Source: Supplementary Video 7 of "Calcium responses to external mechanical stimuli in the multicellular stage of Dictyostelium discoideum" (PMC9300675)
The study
The authors use fluorescent calcium sensors to follow cytosolic calcium in the social amoeba Dictyostelium discoideum, from starved single cells to multicellular stages, and test which calcium sources are involved.

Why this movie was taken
It is the mutant counterpart of a wild-type development movie. The cells lack iplA, which encodes a calcium channel homologous to the IP3 receptor. They express GCaMP6s (green, brighter when cytosolic calcium rises). Cells were starved and plated on water agar, under liquid paraffin for imaging. Left panel: DIC (transmitted light). Right panel: GCaMP6s fluorescence of the same field. Epifluorescence microscope; images acquired every 20 s according to the legend, though the file may not keep every frame. The printed clock (h:min:s) is time after starvation, running from 03:00:00 to 07:29:20. Scale bar 1 mm. In epifluorescence, brightness also depends on how thick the cell layer is, not only on calcium.

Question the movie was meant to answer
How does the GCaMP6s signal behave in space and time in cells without iplA during this part of development, and how do the cells themselves develop?

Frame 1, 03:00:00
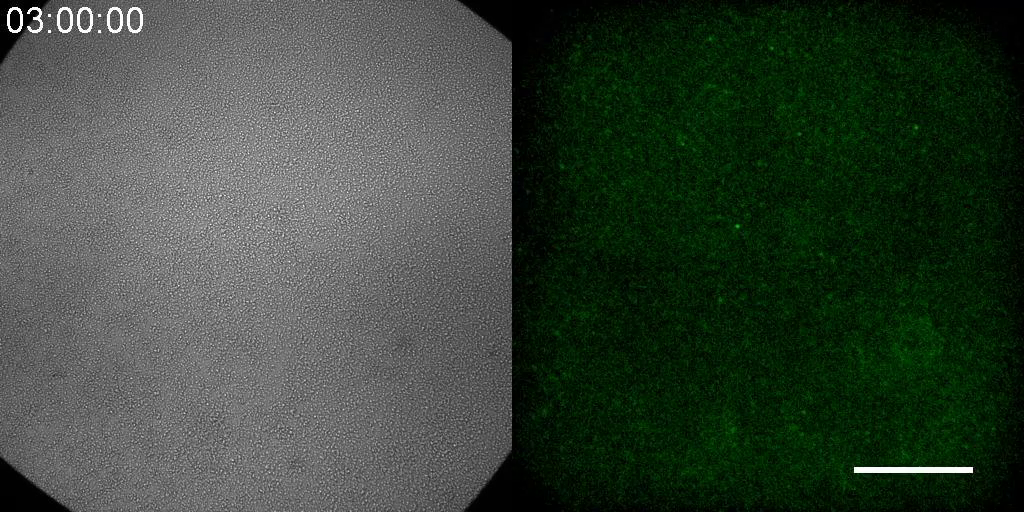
Starved Dictyostelium amoebae stop dividing and turn from solitary feeders into a signalling population. In work on wild-type cells, a cell that senses extracellular cAMP through its receptor cAR1 makes and secretes more cAMP, then adapts while phosphodiesterase clears the signal. Pulses therefore travel as waves every several minutes, and cells crawl toward their source, forming streams and mounds. Each pulse normally also raises cytosolic calcium, by entry from outside and probably release from stores. IplA, the IP3-receptor-like channel, is thought to be needed for much of that rise. Removing it asks two separate questions: do calcium waves still accompany the cAMP relay, and can cells gather without them?

At 3 h these mutants have not begun to aggregate: DIC shows an even, fine-grained lawn with no streams or mounds. GCaMP6s is dim across the layer, consistent with low resting calcium, and no clear wavefront crosses it. A few isolated bright points may be single cells with raised calcium, or just rounded, dying or strongly expressing cells. A faint, roughly ring-shaped patch toward one edge could be a weak local response or uneven cell density; one frame cannot tell. Nor can it exclude cAMP signalling, which GCaMP6s does not report directly.

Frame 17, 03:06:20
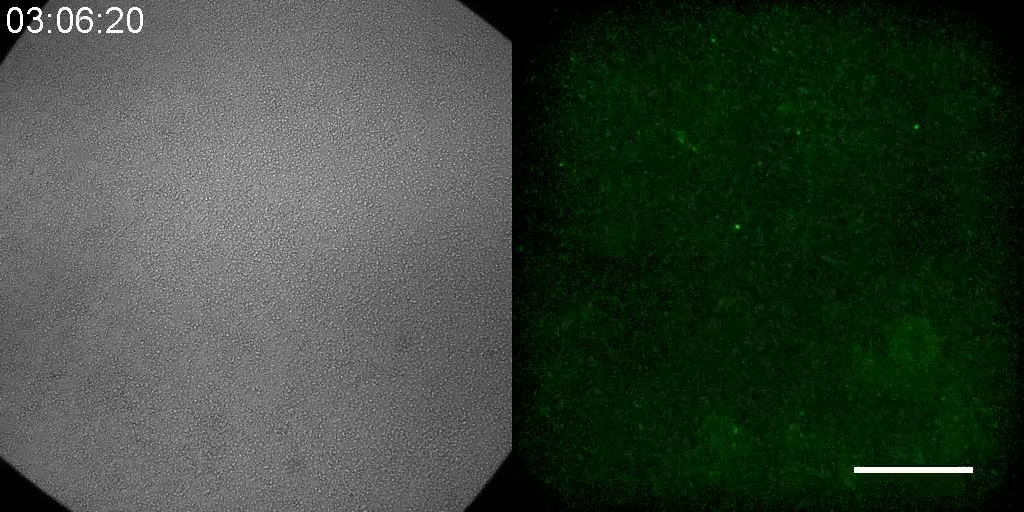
The mutant lawn stays in its pre-aggregation state: over about six minutes the cells form no streams or mounds, and no GCaMP6s wavefront crosses them. In work on wild-type cells, cAMP waves travel at a few hundred micrometres per minute, so a front as bright as its calcium response would take many minutes to cross this roughly 4 mm field and should have been caught. Either the cells are not yet relaying strongly, which is plausible at 3 h, or they relay cAMP with too little calcium rise to see; the movie cannot yet separate these.

The patch near one edge keeps its place and does not spread, which argues against a travelling response and favours locally denser or thicker cells, or steady background. The brightest points also stay lit and nearly fixed, unlike brief calcium spikes in crawling amoebae, so they are probably rounded, dying or strongly expressing cells. The finer speckle fades, but video compression could account for this, so I would not read it as falling calcium.

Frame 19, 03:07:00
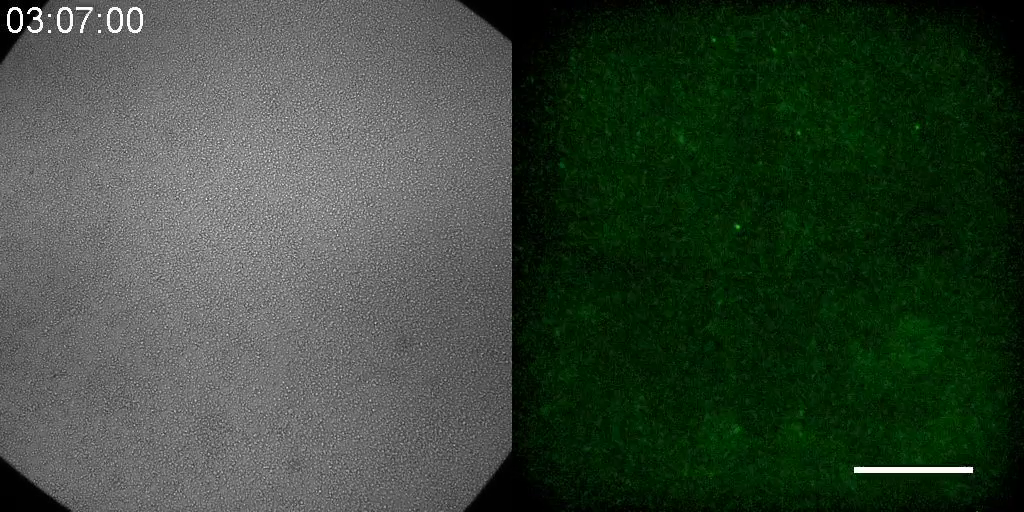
The mutant amoebae remain an even, unaggregated layer, and this 40 s interval shows no convincing calcium event. The GCaMP6s haze does step up by about a sixth across the lawn, more than its usual frame-to-frame flicker, but it does so everywhere at once and without a leading edge. At the speeds known from wild-type cells, a relayed front would move roughly 0.1 to 0.3 mm in this time, so cells 4 mm apart could not be triggered together by it. The brightest points rise no more than the dim lawn, as added background would do, so a change in illumination or encoding fits better than a synchronous calcium rise.

The broad patch near the edge shows no displacement, which again favours uneven cell density or background, and the brightest points persist in place like rounded or strongly expressing cells. Forty seconds is short compared with the several minutes between cAMP pulses, so this quiet says little about whether loss of IplA abolishes the calcium response, and nothing direct about cAMP relay.

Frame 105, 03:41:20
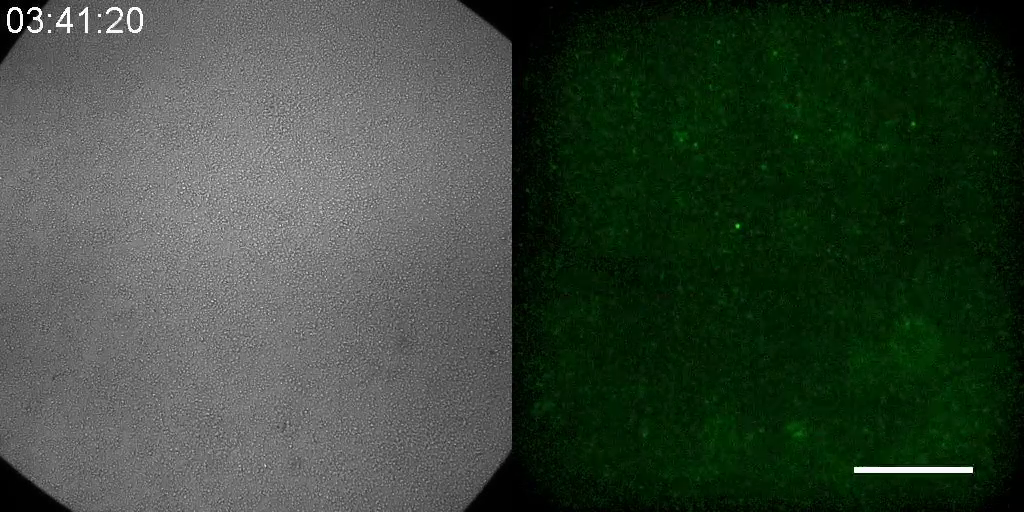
The mutant amoebae spend these 34 minutes still in the pre-aggregation phase, with no large-scale gathering. DIC keeps its even grain, without streams or mounds, and GCaMP6s shows no moving front, rhythm or lasting field-wide rise. In the companion wild-type movie, circular and spiral GCaMP6s waves already cross the lawn every five to six minutes at this clock time, so the mutant lacks a response that normal cells give before any visible gathering. That does not yet prove the response is abolished: these cells may simply mature later, still building up cAR1, adenylyl cyclase and the other relay components, and DIC shows no firm sign yet that they are relaying cAMP.

The broad patch and the brightest points persist almost in place, which makes calcium spikes unlikely. One small spot near the lower margin becomes somewhat more distinct and stays so. This may be a few cells clumping or locally raised calcium; sustained brightness without spread fits clumping better, but the change is slight.

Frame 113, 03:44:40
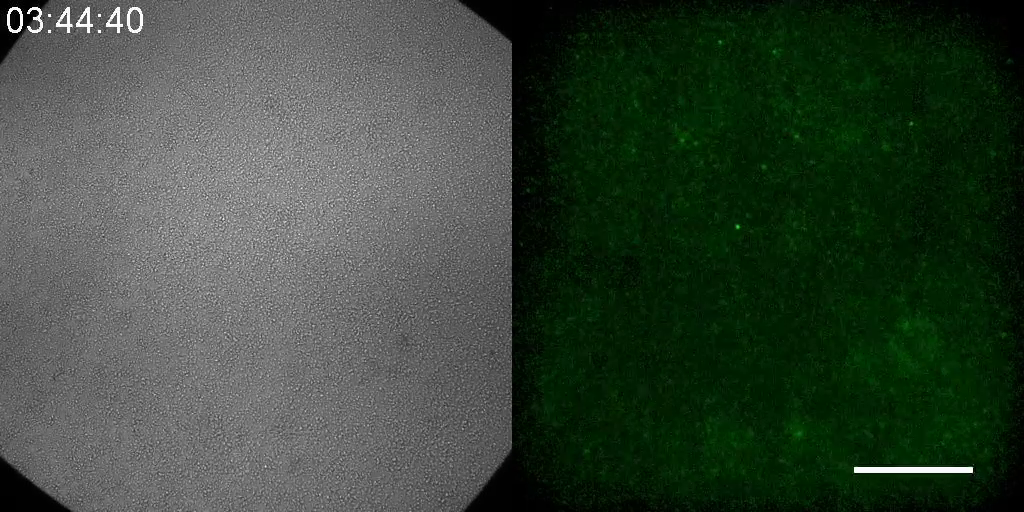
The iplA-null amoebae stay in the pre-aggregation phase, and these 3 min 20 s bring no visible calcium event. GCaMP6s flickers slightly across the lawn but forms no front that advances. At wild-type speeds a front would shift by roughly 0.7 to 1 mm in this time, about a scale-bar length, so a bright one already in the field should have been obvious. The brightest points and the broad patch stay in place, again fitting unusual single cells and uneven density or background better than relayed calcium.

DIC still shows an even layer without streams or mounds. Its broad shading differs faintly between frames; cells changing shape together as cAMP passes can produce such bands in wild-type lawns, but here I cannot follow a band's movement or separate it from uneven illumination. Weak cAMP relay without a detectable calcium rise therefore remains possible, as does relay that has not yet matured.

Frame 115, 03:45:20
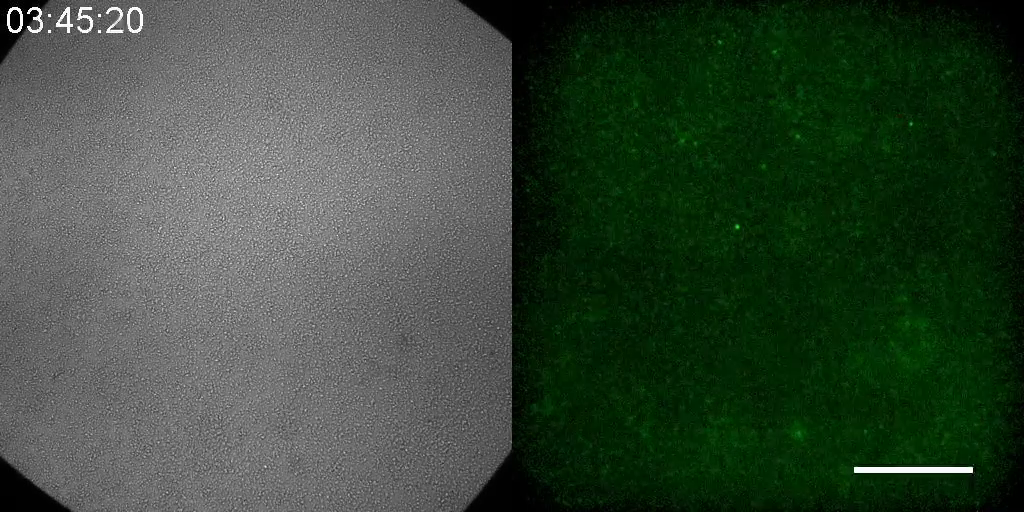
The iplA-null amoebae stay in the unaggregated state, and these 40 s bring no identifiable calcium response. GCaMP6s does step up by about 15 percent across the whole lawn, clearly more than its usual flicker, but all parts of the 4 mm field change together and no front advances. A relayed signal could not reach every cell that fast, and the step is no larger where the layer is brighter, so added background or a change in recording fits better than calcium entering all cells at once. The bright point near the centre and the small spot near the lower margin stay in position and do not flash separately, again fitting a rounded or strongly expressing cell and a small clump better than cells spiking in response to cAMP pulses.

DIC still shows separate cells in an even layer. Its broad shading again differs a little, but I cannot follow a band moving through the cells, so it gives no firm sign of cAMP waves. The interval is much shorter than a typical wild-type pulse cycle, so it adds little to the open question of whether relay has yet to mature or is running without a visible calcium rise.

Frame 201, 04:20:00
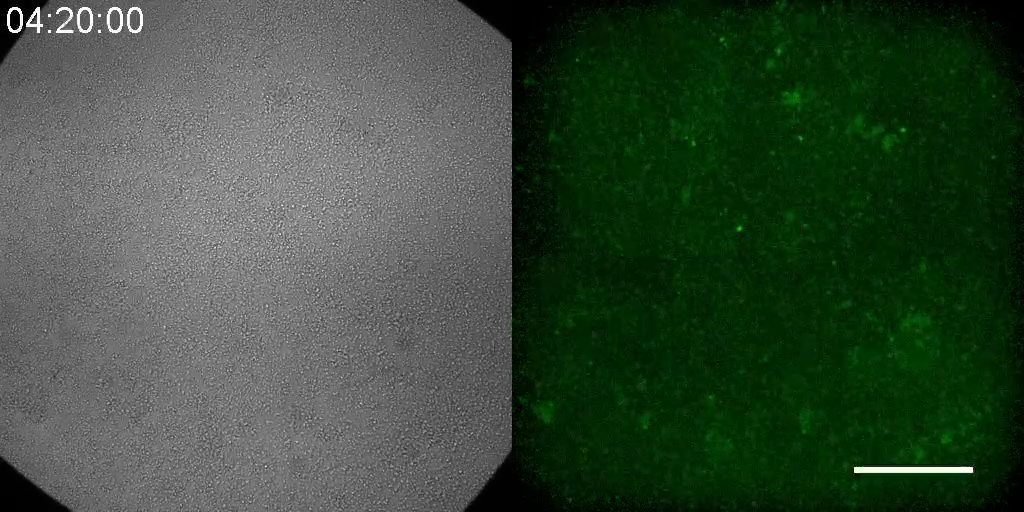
The iplA-null amoebae begin to gather into many small local clusters, and they now start to move in waves. Fuzzy GCaMP6s patches roughly 0.1 to 0.2 mm wide emerge at scattered sites, the first by about 03:52 and clearest by 04:20. They strengthen gradually in place, and several coincide with darker, coarser patches in DIC, so cells piling up fit better than raised calcium, although a modest rise inside the clusters cannot be excluded.

From about 04:00, cell movement in DIC rises in bands that spread outward from the upper clusters every four to five minutes, weak at first and firmer by 04:20. In other work such movement waves are caused by cells responding together to the rising phase of each cAMP wave (PMC6478855), so cAMP relay is probably now running, though cAMP itself is not imaged. GCaMP6s shows no matching wavefront, so 'relay not yet mature' becomes a weak explanation for the missing calcium waves. Local gathering probably reflects chemotaxis toward this cAMP; in other work iplA-null cells also aggregate (PMC555532). No streams have formed yet.

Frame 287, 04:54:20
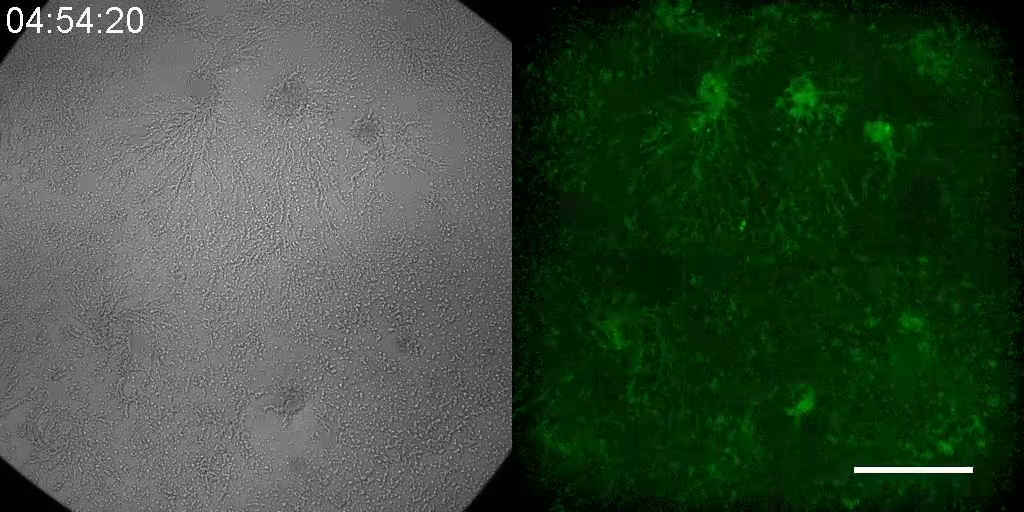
The iplA-null amoebae now aggregate in earnest, streaming into several centres while movement waves sweep the lawn. Between about 04:20 and 04:55, bands of faster cell movement in DIC spread outward as rings from the upper centres, roughly every four to four and a half minutes and at about 0.3 to 0.4 mm per minute. That period and speed match the waves in the companion wild-type movie, where the same DIC bands keep step with GCaMP6s waves. Relayed cAMP is therefore very probably being made and followed without IplA, and immature relay no longer explains the missing calcium waves: GCaMP6s varies in step with the bands by only about 0.2 percent or less, against roughly 2 to 3 percent in wild type, and a change in cell shape could cause that much.

Several early clusters become centres: they compact through about 04:37, short radial files of cells appear around 04:42 to 04:48, and by 04:54 branching streams reach roughly 1 mm. Other clusters shrink or stay weak, probably losing cells to stronger neighbours. GCaMP6s brightens along the streams and centres seen in DIC, best explained by cells piling up. One centre is a ring with a dimmer middle, perhaps cells circling a spiral-wave core, but rotation is not visible.

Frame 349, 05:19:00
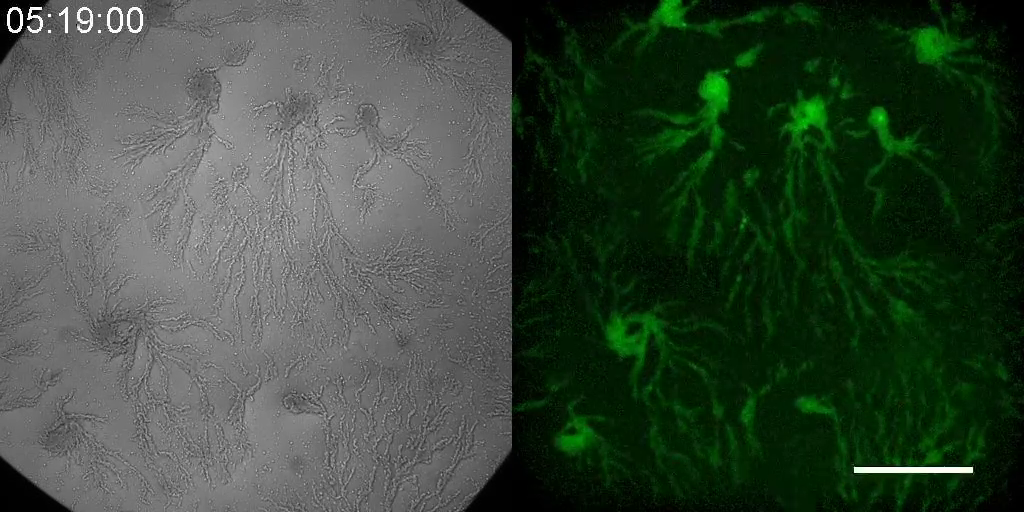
The iplA-null amoebae now carry out full-scale streaming, drawing most of the lawn into separate territories. Order spreads outward: fine files near the upper centres merge into thick branches by about 05:06, and distant lower cells line up by 05:11 to 05:15, leaving agar bare. The outward movement waves in DIC continue past 05:00 and then fade from view as the even lawn breaks up, which fits each cell relaying cAMP to those behind it; adhesion to neighbours probably reinforces the streams. The upper ring closes into a compact mound, while a lower-left centre develops a hollow loop with curved arms, perhaps around a rotating cAMP wave. Some files lose their connection to a centre, and a small knot forms between territories, suggesting competing signals.

GCaMP6s rises gradually where DIC shows cells piling up and falls where they leave, with no bands moving along streams, whereas wild-type streams in the companion movie pulse clearly at this clock time. Aggregation thus proceeds without comparable calcium waves. Two mid-field bright points shift less than about 40 micrometres while streams form around them, so they stay nearly put and may be unhealthy cells.

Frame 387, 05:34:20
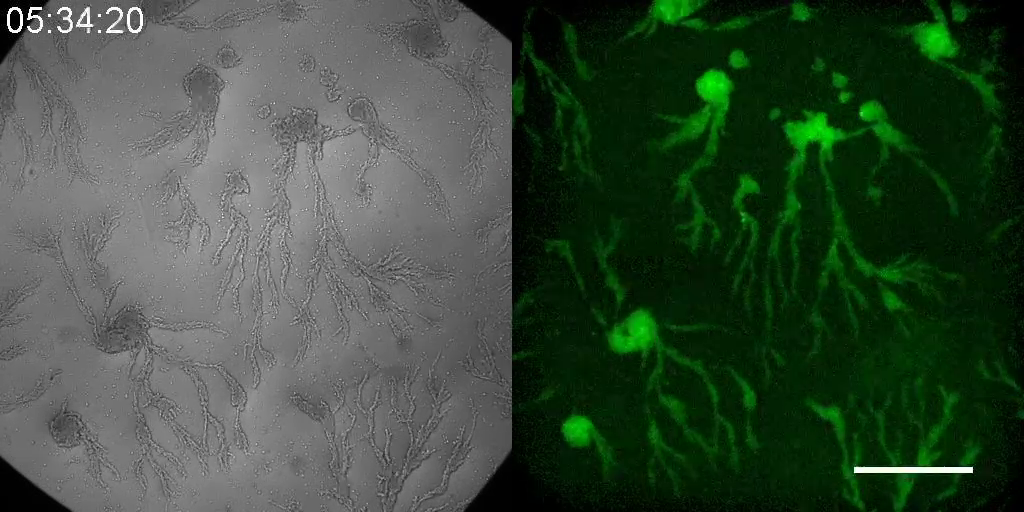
The iplA-null amoebae now consolidate their streams and begin turning centres into mounds. Fine parallel files merge into fewer, thicker cords, probably because cells follow the cAMP relayed by those ahead and adhere to neighbours. The lower-left loop shrinks from about 05:24 and has filled in by 05:34. The centre below it rounds up by about 05:27, its arms reduced to one short stream.

Territories also rearrange. By 05:27 a bridge joins the upper middle centre to its right-hand neighbour, and it thickens while that centre becomes broad and lobed, suggesting competing attraction. A hooked stream head stays separate below, and small leftover groups round into isolated clumps.

GCaMP6s brightens steadily in the compacting mounds and cords, matching denser DIC, so cell thickness still explains it best. Local brightness fluctuates by only about 3 percent and without a shared rhythm, while wild-type streams and mounds at this clock time swing by about 8 to 9 percent every three to four minutes. Streaming and compaction therefore do not need calcium waves of normal size.

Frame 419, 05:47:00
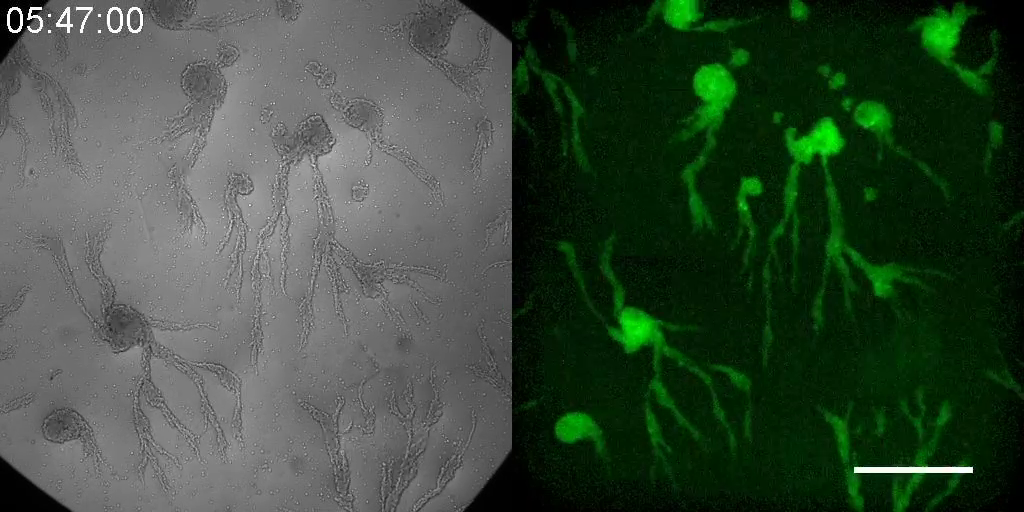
The iplA-null amoebae continue turning streams into mounds, and the contest between the two upper-right centres is settled by separation. The bridge joining them thins and breaks between about 05:36 and 05:38. Its stub is drawn back into the lobed middle centre, which rounds up on one side, while its neighbour forms a separate round mound. Each centre probably now dominates cAMP signalling locally, with cell adhesion helping to pull the groups compact.

Elsewhere, side branches merge into fewer cords and trailing ends draw inward. The hooked stream head becomes a small mound, and a clump cut off below the right-hand mound rounds up alone. A node also thickens where branches converge, perhaps the start of another centre.

GCaMP6s follows the dense tissue, with no progressing band or regular pulse. The bright points in the hooked stream, nearly stationary before, now travel about 0.13 mm headward at roughly 10 micrometres per minute, a crawling speed, so they may be live cells or ones carried along by the stream.

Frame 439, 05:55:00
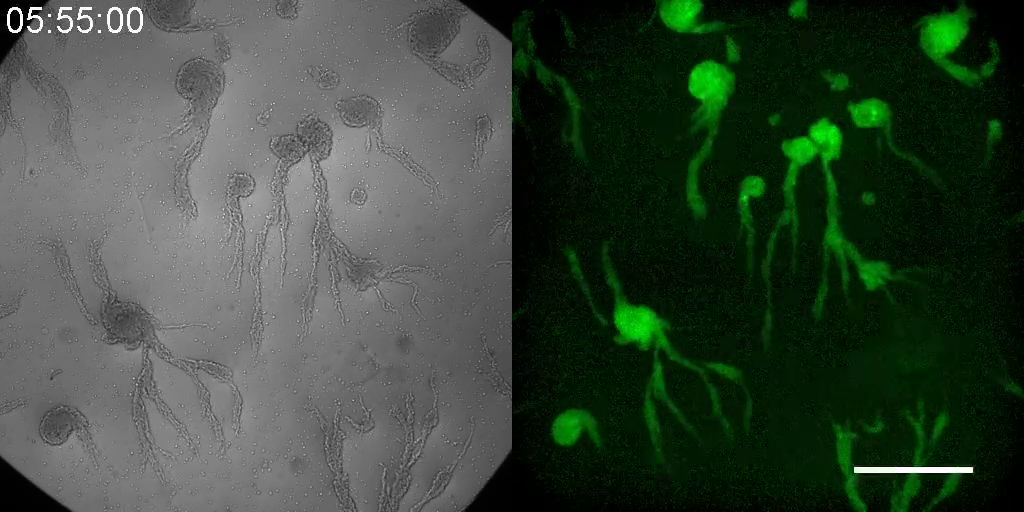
The iplA-null amoebae keep compacting their aggregates, and the lobed middle centre resolves into two touching mounds, each fed by its own stream. The curled left lobe closes up by about 05:51, then rounds into a second mound with a clear notch between the pair. Cells within each lobe probably adhere and follow local cAMP more strongly than they are drawn next door. Leftover groups are not all isolated: one joins the right-hand mound, giving it a small side lobe, and two nearby clumps merge. The upper-left mound absorbs most of its fine side files, and its trailing stream smooths into one cord. The branch node also thickens as its outer files thin.

GCaMP6s still follows dense tissue. Along streams about 1.5 mm long a wave at wild-type speed would take several minutes, so a bright one would have been caught, and none appears. Weak responses remain possible.

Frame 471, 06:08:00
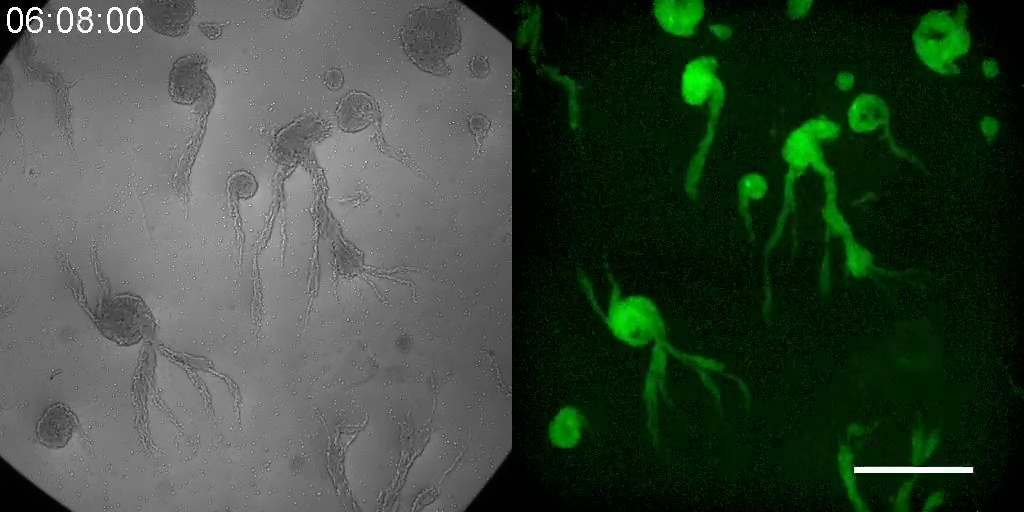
The iplA-null amoebae pass further from streaming into mound formation, and the twin mounds fuse. Their notch fills by about 06:01, and by 06:08 they form one hooked mass fed by both streams, so my reading of two resolved mounds was premature. Adhesion and a shared dominant cAMP signal probably pulled them together.

Other mounds smooth their outlines as streams shorten and join at the side, giving comma shapes. The right-hand mound shows why: its DIC texture turns at about 2 degrees per minute, so its cells circle while new ones join at the flank; turning elsewhere is slower and less certain. The branch node is drawn along its thickening cord. Not every group holds: the lone clump below the right-hand mound loosens from about 06:04 into a streak, perhaps released by weak cohesion or signalling.

GCaMP6s develops dim middles in the upper-right and right-hand mounds by 06:05 to 06:08. DIC still shows cells there, so thinner ring-like mounds fit best, as circling cells would form, though lower central calcium is possible. No wave runs along the streams or pulses regularly in the mounds.

